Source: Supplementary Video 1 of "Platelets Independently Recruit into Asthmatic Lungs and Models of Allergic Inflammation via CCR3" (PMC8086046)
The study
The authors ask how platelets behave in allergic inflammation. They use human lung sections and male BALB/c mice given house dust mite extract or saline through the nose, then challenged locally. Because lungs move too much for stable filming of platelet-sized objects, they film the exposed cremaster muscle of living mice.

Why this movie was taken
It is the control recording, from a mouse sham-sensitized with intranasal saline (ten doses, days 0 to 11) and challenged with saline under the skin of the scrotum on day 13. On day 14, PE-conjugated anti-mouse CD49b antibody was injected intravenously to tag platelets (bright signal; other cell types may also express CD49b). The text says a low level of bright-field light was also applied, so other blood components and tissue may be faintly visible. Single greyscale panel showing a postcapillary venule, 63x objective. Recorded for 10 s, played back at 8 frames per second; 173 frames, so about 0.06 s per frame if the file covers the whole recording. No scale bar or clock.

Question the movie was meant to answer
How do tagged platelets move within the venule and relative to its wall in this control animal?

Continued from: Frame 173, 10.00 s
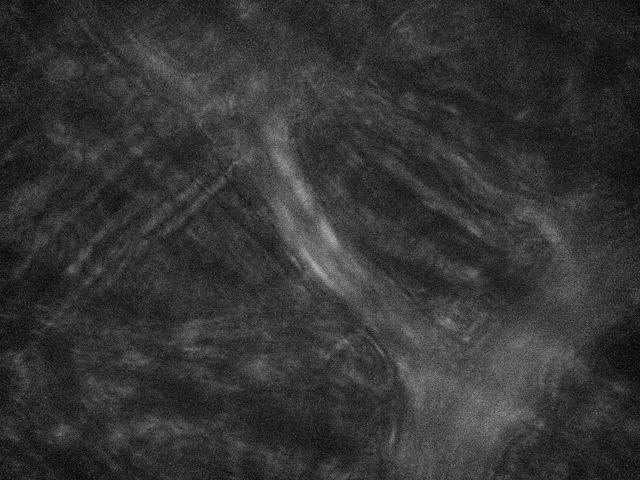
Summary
This venule collects blood from two upstream arms and drains it through a narrow branch into a wider trunk, which also carries blood from a third arm. CD49b-tagged bodies, presumably mostly platelets, arrive in uneven bursts. Tracking from 2.50 to 2.62 s showed a broad body crossing into the trunk, and bursts at 7.44–7.73 s and 8.20–8.55 s likewise passed without settling. Inner bodies typically moved about 0.8 of a branch width per frame and wall-side bodies about 0.3–0.6, as viscous shear predicts.

Several bodies stopped and then left. One halted on the branch wall at 0.35–0.64 s; another spot just upstream of the junction held from 4.71 to about 5.1 s. A wall site nearby was occupied from 5.64 s, with a compact body fixed from 6.05 to 6.69 s that then slid away. A fourth body was held at 8.14–8.37 s and afterwards moved down the same lane at half a branch width per frame. Slowing at 1.34–1.40, 2.73–2.85 and 8.90–9.07 s was less certain. Longest of all, signal stayed fixed where a narrow feeder enters the third arm, from 4.07 to 7.27 s. At 10.00 s, fresh streaks occupied the branch and no adherent layer had formed. In other venules, resting endothelium limits attachment with nitric oxide, prostacyclin and low surface P-selectin; none was measured here.

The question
In this control animal, tagged bodies mostly travel through the venule with the blood, many gliding beside its wall. A few touch the wall, stop for about a quarter of a second to one second and release; one site at a feeder mouth held signal for about 3 s. In untreated mouse cremaster venules, platelets labelled the same way also adhered little and were seen to touch down and quickly release [PMC3176312]. No body stayed attached for the whole recording, and none of these sites held a deposit at 10.00 s.

The movie answers the question partly: clearly for overall transport, for the existence of short catches and for absence of lasting accumulation, less so for their number and cause. Overlapping, defocused bodies, possible CD49b-bearing leukocytes and the missing scale prevent reliable counts or absolute speeds. One 10 s control recording cannot show how allergen changes this behaviour.

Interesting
First, the two upstream arms seem to load opposite wall lanes (8.55–8.66 s, and again at 10.00 s). Entry route may therefore determine which endothelium platelets meet. I am moderately confident; separately coloured platelets infused upstream, with flow mapping, could test this.

Second, three held bodies (released near 0.7, 5.2 and 8.4 s) let go as a large group came close. Passing cells may disturb local flow enough to break weak bonds. However, the body held to 6.69 s sat through bright streaks running past it at about 6.0–6.2 s, so the timing may be chance. Confidence is high that these bodies were held, low for that cause. Faster imaging of many events, with GPIb or P-selectin blockade, could separate bond failure from flow disturbance.

Third, at the feeder mouth the fixed signal more than doubled at 4.36 s, fell by about half at 4.94 s, then dimmed slowly until it vanished after 7.27 s. A second body joining and leaving a retained one would look like this, and other signal crossed the same inlet within a few frames at 8.84–8.95 s. Confidence is moderate for retention, low for whether it was adhesion or wedging in a narrow opening; sparse labelling with CD41 or GPIb, a leukocyte marker and volumetric imaging would distinguish them.

